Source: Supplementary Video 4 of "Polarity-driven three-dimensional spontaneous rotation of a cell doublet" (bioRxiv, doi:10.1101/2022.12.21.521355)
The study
The authors embed single MDCK II cells (dog kidney epithelial line) in a thin layer of Matrigel close to the coverslip, where cell pairs (doublets) form from the division of a single cell. They study the shape and motion of doublets in three dimensions with live imaging, 3D segmentation, mechanical perturbations and theory.

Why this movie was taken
It is the typical example of the segmentation used for the measurements. No drug or perturbation is mentioned. Left: fluorescence of E-cadherin-mNG (grey), a cell-cell adhesion protein; the legend does not say whether this view is a projection or a single plane. Right: the computed 3D surface mesh of the same sample; the legend does not explain the mesh colours. Spinning disk stacks, z-step 1 µm, methods give one stack every 10 min for up to 12 h. Clock in hh:mm, printed 00:00 to 12:00; what time zero refers to is not stated for this movie. Scale bar 5 µm (left).

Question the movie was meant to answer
How do the shape, number, position and E-cadherin signal of the cells change over time, and does the mesh follow them?

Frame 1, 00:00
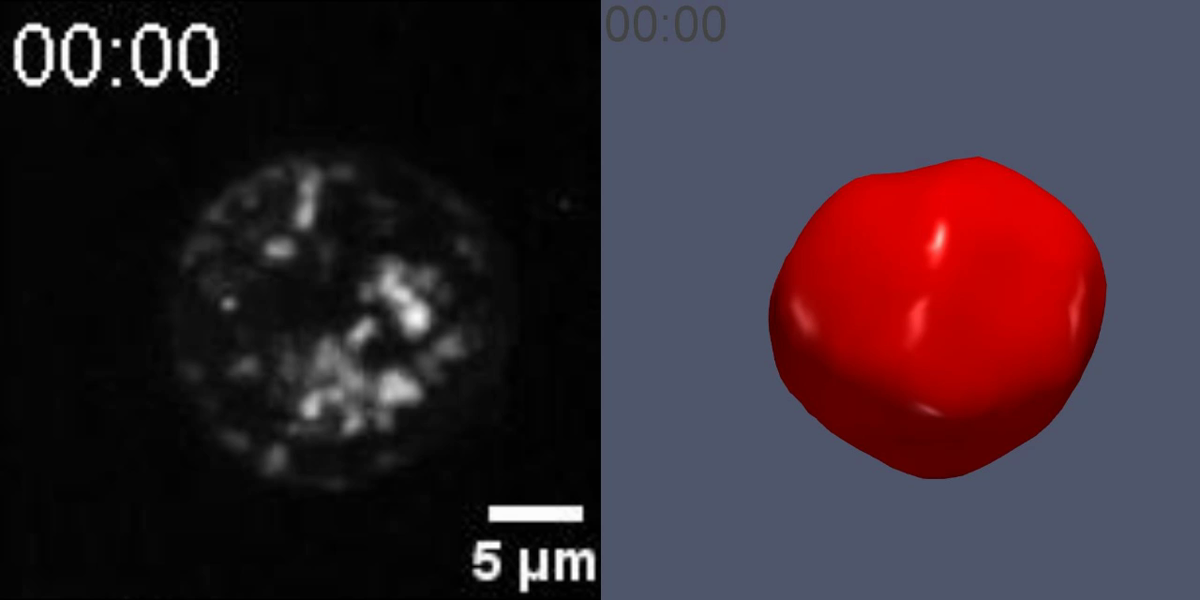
A single MDCK cell lies in Matrigel, a soft matrix rich in laminin and collagen IV that it can grip through integrins. E-cadherin is a transmembrane protein that binds its counterpart on a neighbouring cell and, through catenins, couples to the actin cortex. In epithelia generally, a new contact concentrates E-cadherin while actomyosin tension shapes the free surfaces. If this cell divides, its daughters can build such a junction, and the stacks will test how their shape and position then evolve, with the mesh as the measure.

At present the cell appears to have no partner: the segmentation returns one closed, rounded body, and the E-cadherin outline is a single near-circle about 18 µm across with no bright line dividing it. Without a neighbour to stabilise it at the surface, E-cadherin is only faint and patchy along the periphery and is strongest in clustered puncta inside the outline, off to one side. These are probably endosomal or Golgi-associated pools, although surface clusters are possible if the view is a projection. The dark area beside them could be the nucleus, which is unlabelled. The round outline could mean weak spreading in the gel or approaching mitosis; without a DNA marker, this frame cannot decide.

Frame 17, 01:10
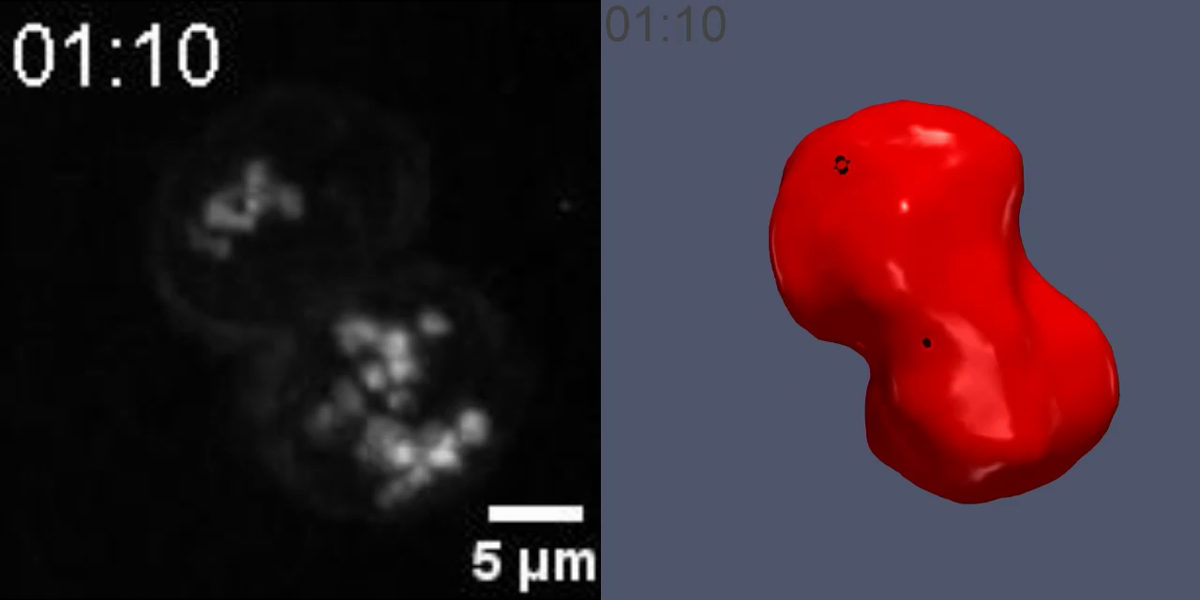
The cell has divided: it was still one undivided round body at 01:00, and by 01:10 it is two rounded lobes joined at a waist, probably because an actomyosin ring constricted the equator within that single 10 min interval. Each lobe is about 13–15 µm across, roughly what halving an 18 µm sphere's volume predicts. Mitotic rounding probably preceded this, but its onset cannot be read from shape, because single cells in this gel are round well before dividing and the daughters are round as well.

Before the split, scattered E-cadherin puncta were lost from the periphery and gathered into fewer, larger clusters on opposite sides of the future division plane. Vesicles being collected toward the spindle poles would fit, but the spindle is unlabelled. The daughters inherited these pools very unequally, the lower one receiving about seven times as much cluster signal as the upper.

No bright E-cadherin line marks their contact yet, so the junction has little detectable cadherin and most signal remains in the clusters. The mesh follows the waist but still encloses both lobes as one object, probably because that boundary is so dim; completed abscission cannot be judged.

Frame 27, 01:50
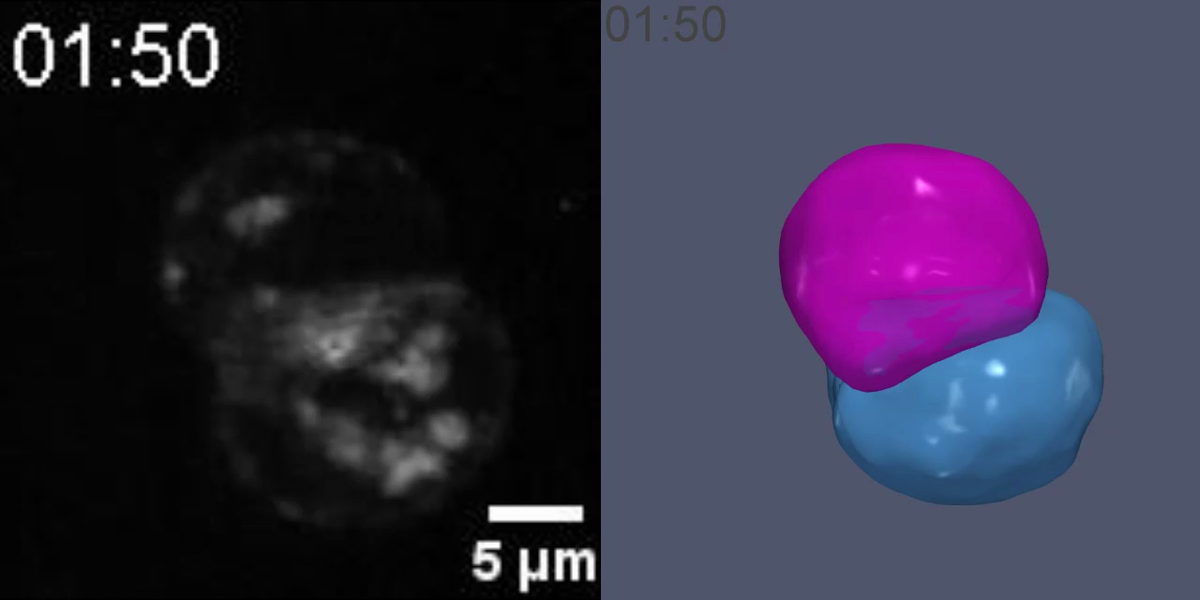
The daughters are now building a cadherin junction and pulling together into a compact doublet. E-cadherin appears as a streak along their contact by 01:20, within one 10 min interval, then spreads by 01:50 into a broad, uneven band. This is probably the contact face seen obliquely: the mesh shows the upper daughter increasingly overlapping the lower one, so the interface has tilted relative to the view, and widening of the band cannot be read as growth alone.

The waist becomes shallower and the pair shortens by roughly a tenth, as expected if adhesion and lowered cortical tension at the contact let it expand against the tension of the free surfaces. Trans-binding probably traps E-cadherin diffusing in the membrane, with recycling vesicles adding more; the upper daughter's internal cluster shrinks, but the lower keeps large pools, so their contribution is unproven.

The mesh separates into two bodies just as the junction appears, supporting the idea that a dim boundary had hidden it. This does not date abscission.

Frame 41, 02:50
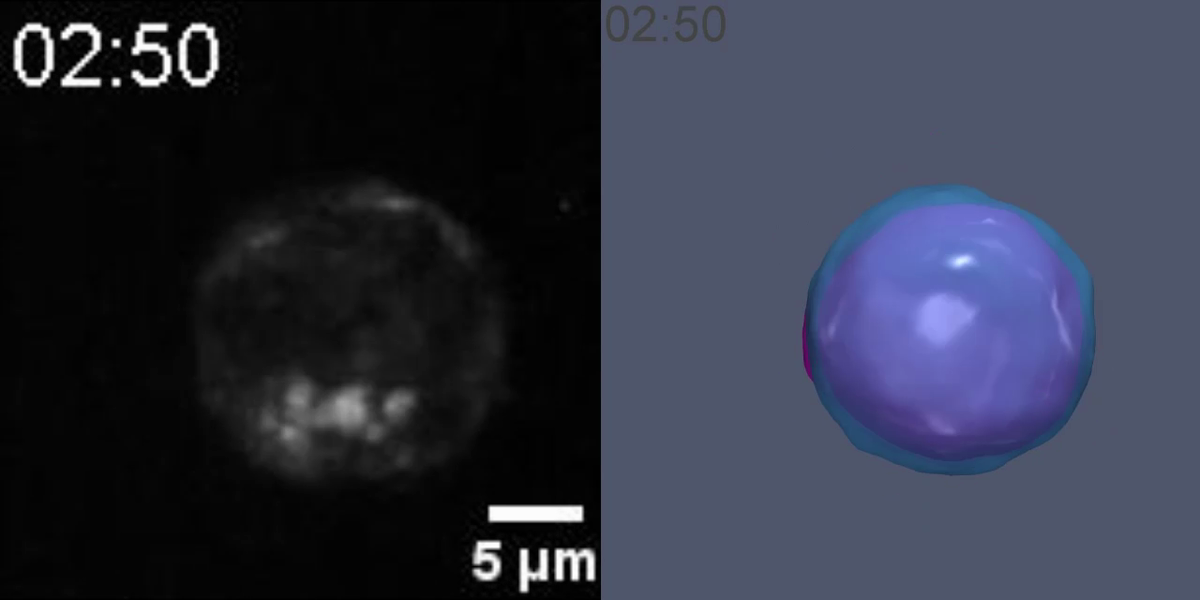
The doublet is now turning as a unit, tumbling about its shared centre while the daughters stay joined. The broad cadherin band narrows to a thin line about 16 µm long by 02:10, when the junction is edge-on, confirming that its earlier width was largely tilt. The waist is nearly gone in this view, so the compaction was real.

Over the next 40 min the junction swings roughly 90° to nearly face-on, about 2° per min. The mesh places the lower daughter in front of its sister, reversing their earlier overlap. The 16 µm circle is therefore two cells viewed end-on, and the loss of the bright line is not junction loss. E-cadherin is now brighter along parts of the rim than centrally, suggesting enrichment at the contact edge.

The pair barely translates, which argues against drift. Probably each daughter pulls on the matrix through integrins with differently directed actomyosin forces, producing a torque; the curved interface at 02:20–02:30 hints at such asymmetry, but myosin is unlabelled.

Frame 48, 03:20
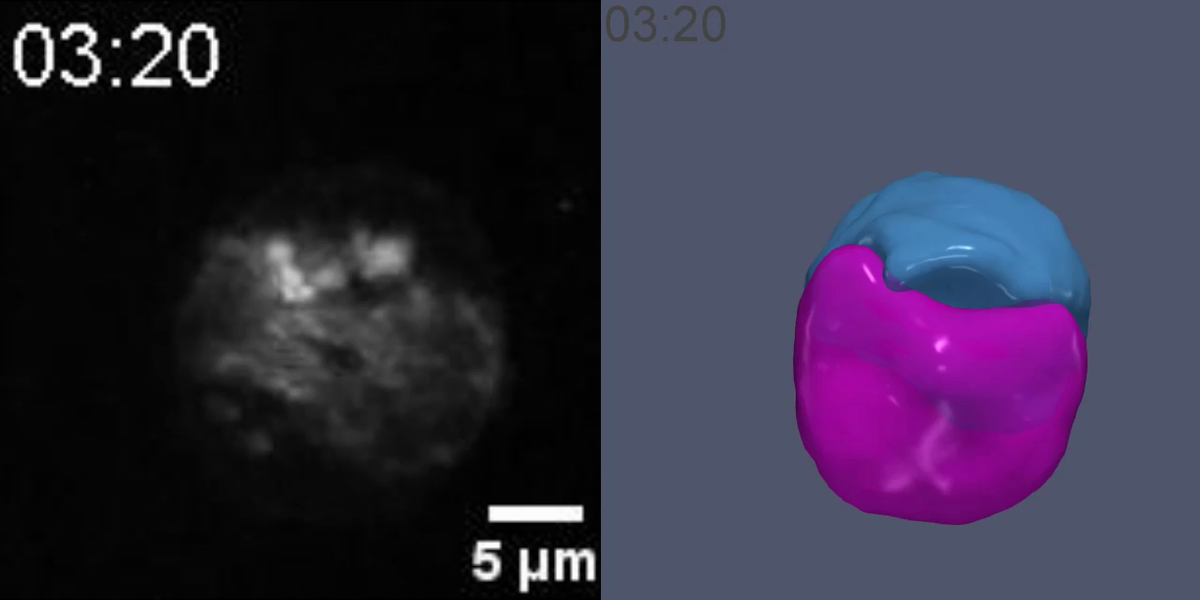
The doublet keeps tumbling in the same sense, so its rotation is persistent and not a single reorientation. The daughter in front at 02:50 moves up by 03:00–03:10 and lies behind its sister by 03:20. The junction must therefore have passed edge-on between the last two stacks, turning more than 90° in 30 min, at least as fast as before. That daughter's large E-cadherin pools travel about 8 µm with it, as expected if cell contents turn with the pair.

At 03:00–03:10 the junction is bent into a cup, one daughter bulging into the other. Unequal cortical tension or pressure could do this, and such asymmetry probably accompanies the torque. E-cadherin is bright at the contact edges, strengthening the case for rim enrichment. The tilted face at 03:20 is streaky with a small dark gap, perhaps cadherin clusters tied to actin; a nascent lumen is unproven.

The mesh follows the exchange, but its new notch and hollow beside the bright pools may be segmentation errors.

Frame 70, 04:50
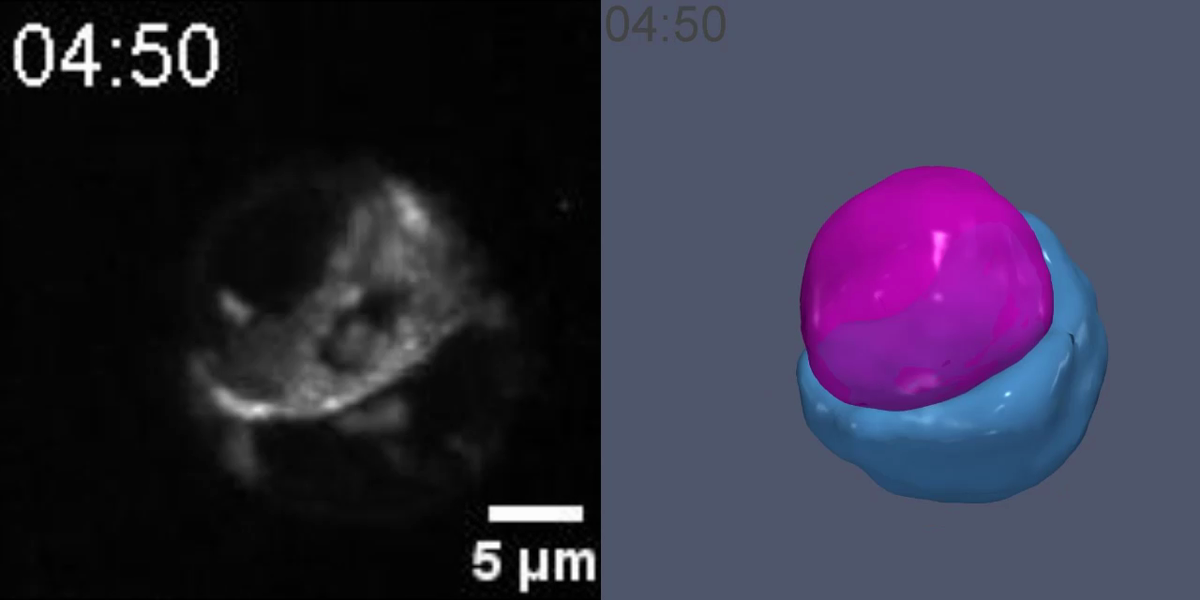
The doublet completes a full turn and keeps going, so its torque is sustained. The front daughter rises past its sister, lies behind it by 04:00, and by 04:30 is back in front and below; one revolution takes about 70 min (roughly 5° per min), in the same sense as before and with little translation. The axis wobbles, as the oblique junction at 04:50 shows.

At 04:20 and 04:50 the junction arches into the daughter that holds the large E-cadherin pools, opposite to the cup of 03:00–03:10, which bulged into her sister. The contact is therefore bent, but which daughter appears indented depends on the moment and the view; tilt of a disc-like contact also makes its edges look arched. Unequal cortical tension could bend it, but a fixed one-sided difference is not supported.

E-cadherin outlines the contact with angular, bright corners at 03:40, supporting rim enrichment. A cadherin-poor gap recurs in the contact and is already about 4–5 µm across at 04:10, making a real gap likelier; it could be a nascent apical site or rim redistribution, but no apical marker decides. The large pools look smaller after 04:20, through delivery, dispersal or viewing angle.

The mesh notch vanished within 10 min, supporting segmentation error.

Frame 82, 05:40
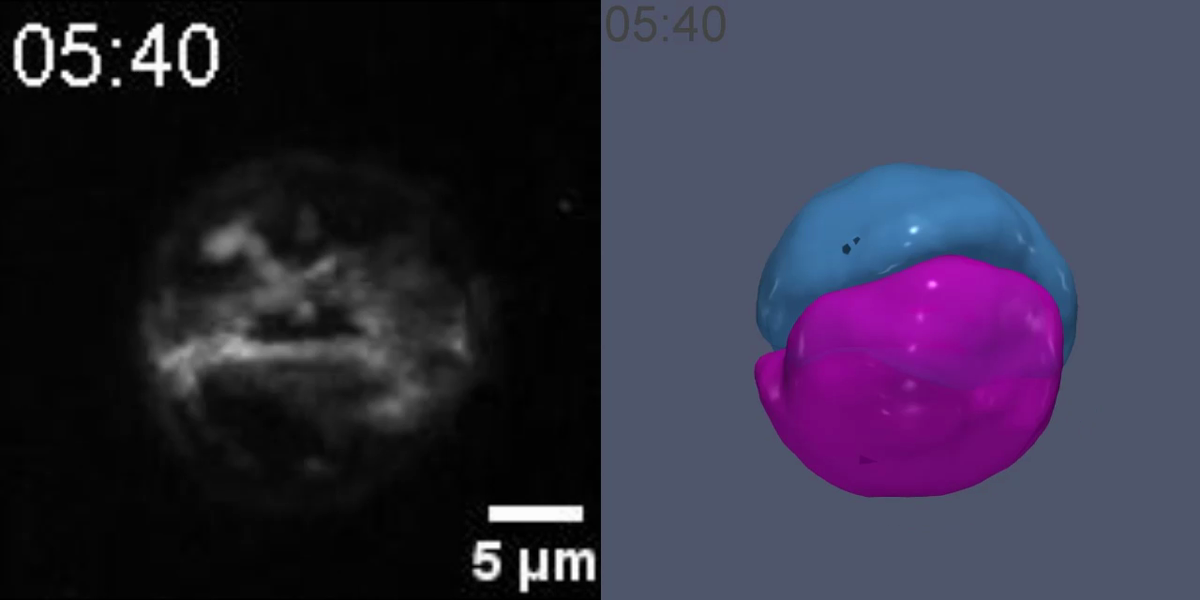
The doublet keeps rotating in the same sense at about the same speed, so its drive is still active. The upper daughter at 05:00 passes behind its sister and is below by 05:30 and in front by 05:40, a half-turn in roughly 30–40 min.

This rotation presents the contact nearly face-on at 05:10–05:20, showing E-cadherin as a broad, patchy ring around a dark area about 6 µm by 3–4 µm. The hole foreshortens to a slit as the contact tilts at 05:30–05:40, so it is a real region of the junction that travels with the pair. In sister doublets of this study, podocalyxin fills just such a break in the contact's E-cadherin, and F-actin clusters at the E-cadherin hole. MDCK pairs elsewhere also deliver podocalyxin to a central apical site at the two-cell stage [PMC4822036]. A nascent apical site is therefore the likelier reading, although this doublet carries no marker that proves it.

The contact bulges into the pool-rich daughter at 05:00 and 05:30. This daughter also holds most internal puncta, and its large cluster is conspicuous again by 05:30, so the earlier apparent shrinkage was probably partly viewing angle.

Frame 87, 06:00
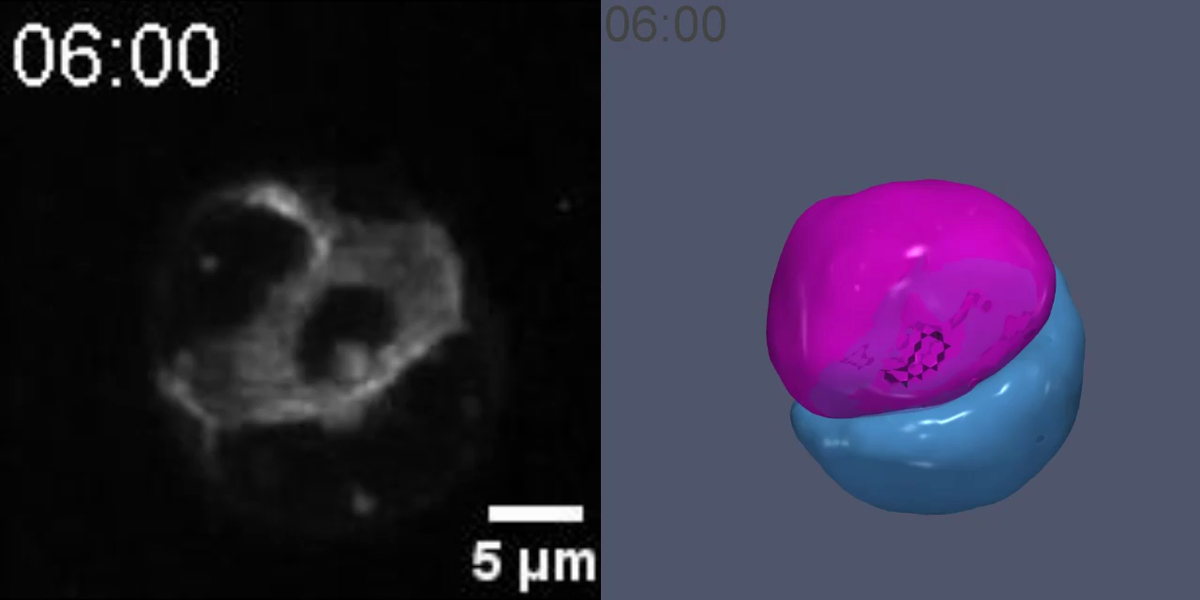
The doublet keeps tumbling in the same sense, at a rate compatible with its earlier ~5° per min. The daughter in front and below at 05:40 covers its sister by 05:50 and rises above it by 06:00, with the pair still close to its original place.

The E-cadherin hole turns with the contact: it opens from a slit to about 5 µm across at 05:50 and remains at 06:00, supporting a stable cadherin-poor domain. A bright patch lies within or over it; this could be a cadherin island or a vesicle cluster in either cell. Nascent apical identity remains unproven.

At 06:00 E-cadherin traces a sheet with a sharp lower edge and a deeply curved edge opposite, so the contact is probably folded in three dimensions, not simply cupped. Uneven cortical tension or locally directed protrusion could bend it, but neither is labelled. The mesh breaks up near the hole, probably because the dim boundary is poorly resolved there, so those perforations are not evidence of cell openings.

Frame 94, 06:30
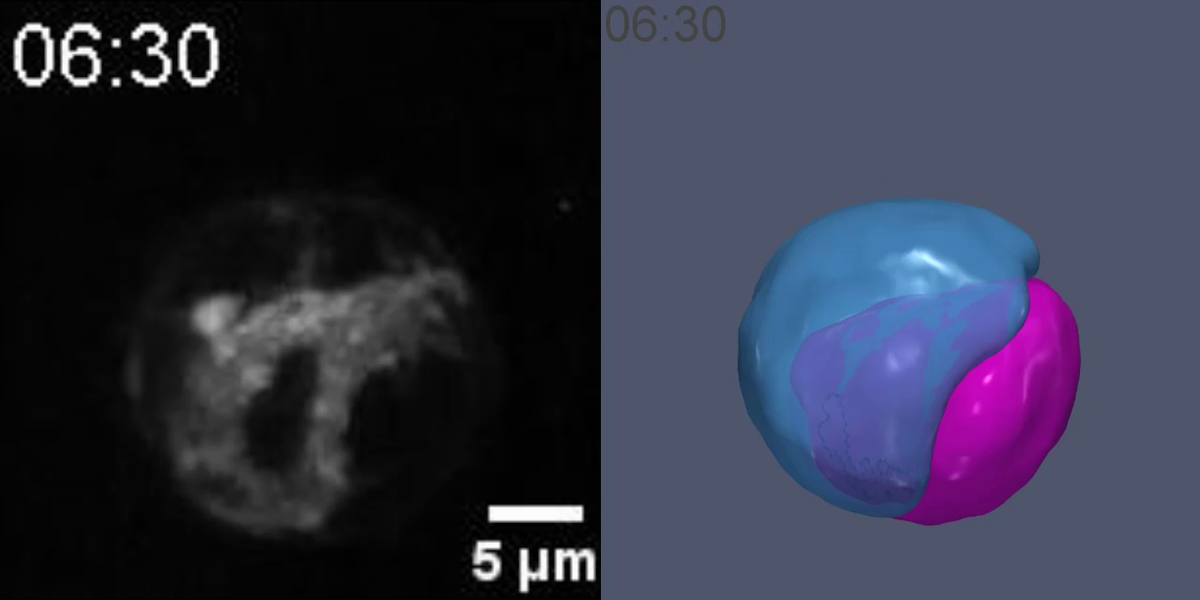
The doublet completes roughly another half-turn in 30 min (about 6° per min), still with little translation, so the torque persists. The daughter below and behind at 06:00 comes to the front by 06:10, then swings round the side and is above its sister by 06:30. This sideways route indicates that the rotation axis has tilted further.

E-cadherin again shows a hole, a slit at 06:10 and an elongated gap about 6 µm long at 06:30, possibly bridged by a thin strand at 06:20. The bright pools lie outside the contact at 06:10 and move with the same daughter, so the patch over the hole at 06:00 was probably one of these clusters, not a junctional island.

At 06:30 the contact has an S-shaped edge, each daughter bulging toward the other in a different place, so the earlier one-sided bulge is an incomplete description. Oppositely directed protrusion or contraction in the two daughters could produce both fold and torque, but actomyosin is unlabelled. The mesh perforations near the hole close by 06:10, supporting segmentation error.

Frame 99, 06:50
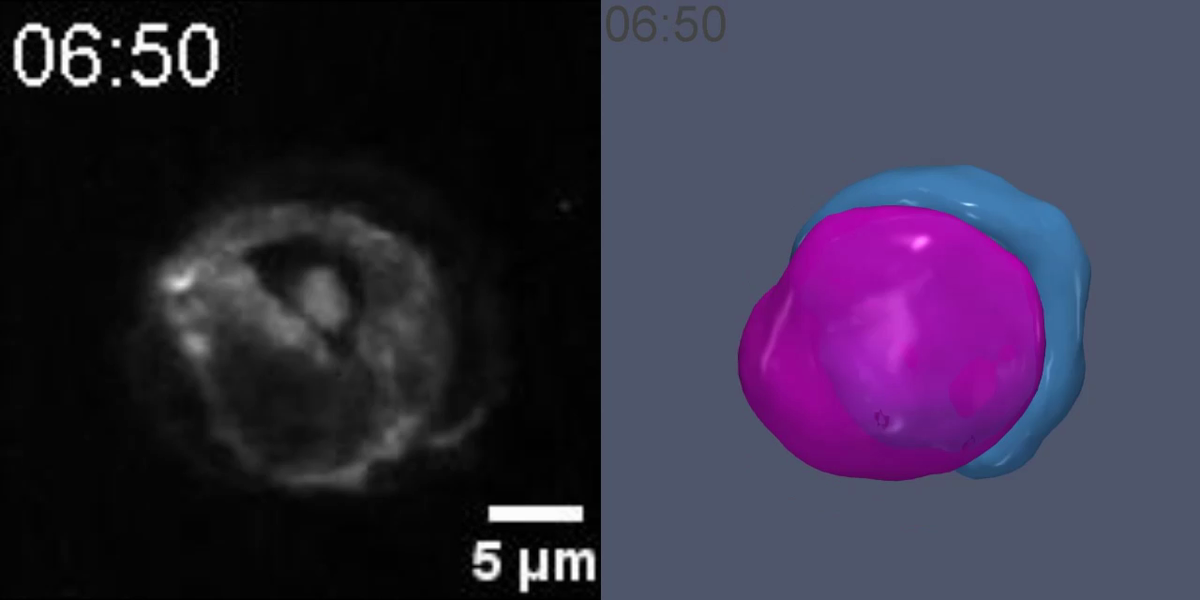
The doublet keeps tumbling in the same sense, and perhaps faster: the daughter in front and above at 06:30 is above at 06:40 and mostly behind its sister by 06:50. That is probably 90° or more in 20 min, with little translation, so the traction-generating machinery is still engaged.

The edge-on contact at 06:40 confirms the S-shaped fold: E-cadherin dips toward the lower daughter on one side and arches into the upper one on the other. Its recurrence in a second orientation supports two opposed bulges, which could reflect locally different cortical tension or protrusion in each daughter.

The cadherin-poor region is a slit about 4 µm long at 06:40 and opens again by 06:50. The large cluster lies clearly inside the upper daughter at 06:40, then appears within the hole once that daughter is behind, supporting an intracellular pool seen through the gap. Its closeness to the hole would suit directed trafficking, but apical identity remains unproven.

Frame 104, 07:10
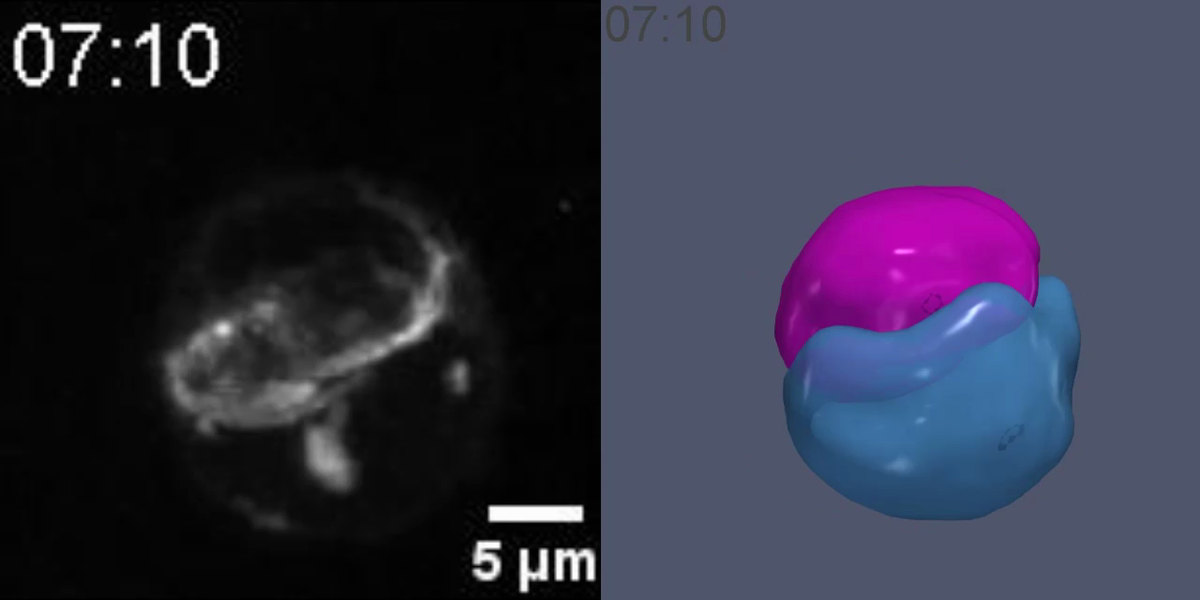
The doublet keeps tumbling in the same sense, so its torque persists. The daughter behind at 06:50 emerges below its sister by 07:00 and is below and in front by 07:10, probably at least another 90° in 20 min, with the pair still turning nearly in place.

E-cadherin rings a dark oval hole of about 5 by 7 µm at 07:00, so the cadherin-poor domain endures; its apparent size still depends on tilt. By 07:10 the oblique contact shows a bright rim around a dimmer interior, supporting edge enrichment, and the mesh boundary is again wavy, as expected of a carried fold.

The large cluster shifts to the hole's edge, then lies inside the lower daughter, the same cell as at 06:40, strengthening the intracellular reading. A narrow extension toward the contact could be vesicle traffic or a membrane fold. A smaller patch travels on this daughter's outer side, away from the junction; it may be free-surface cadherin or peripheral vesicles, and a link to traction is untested.

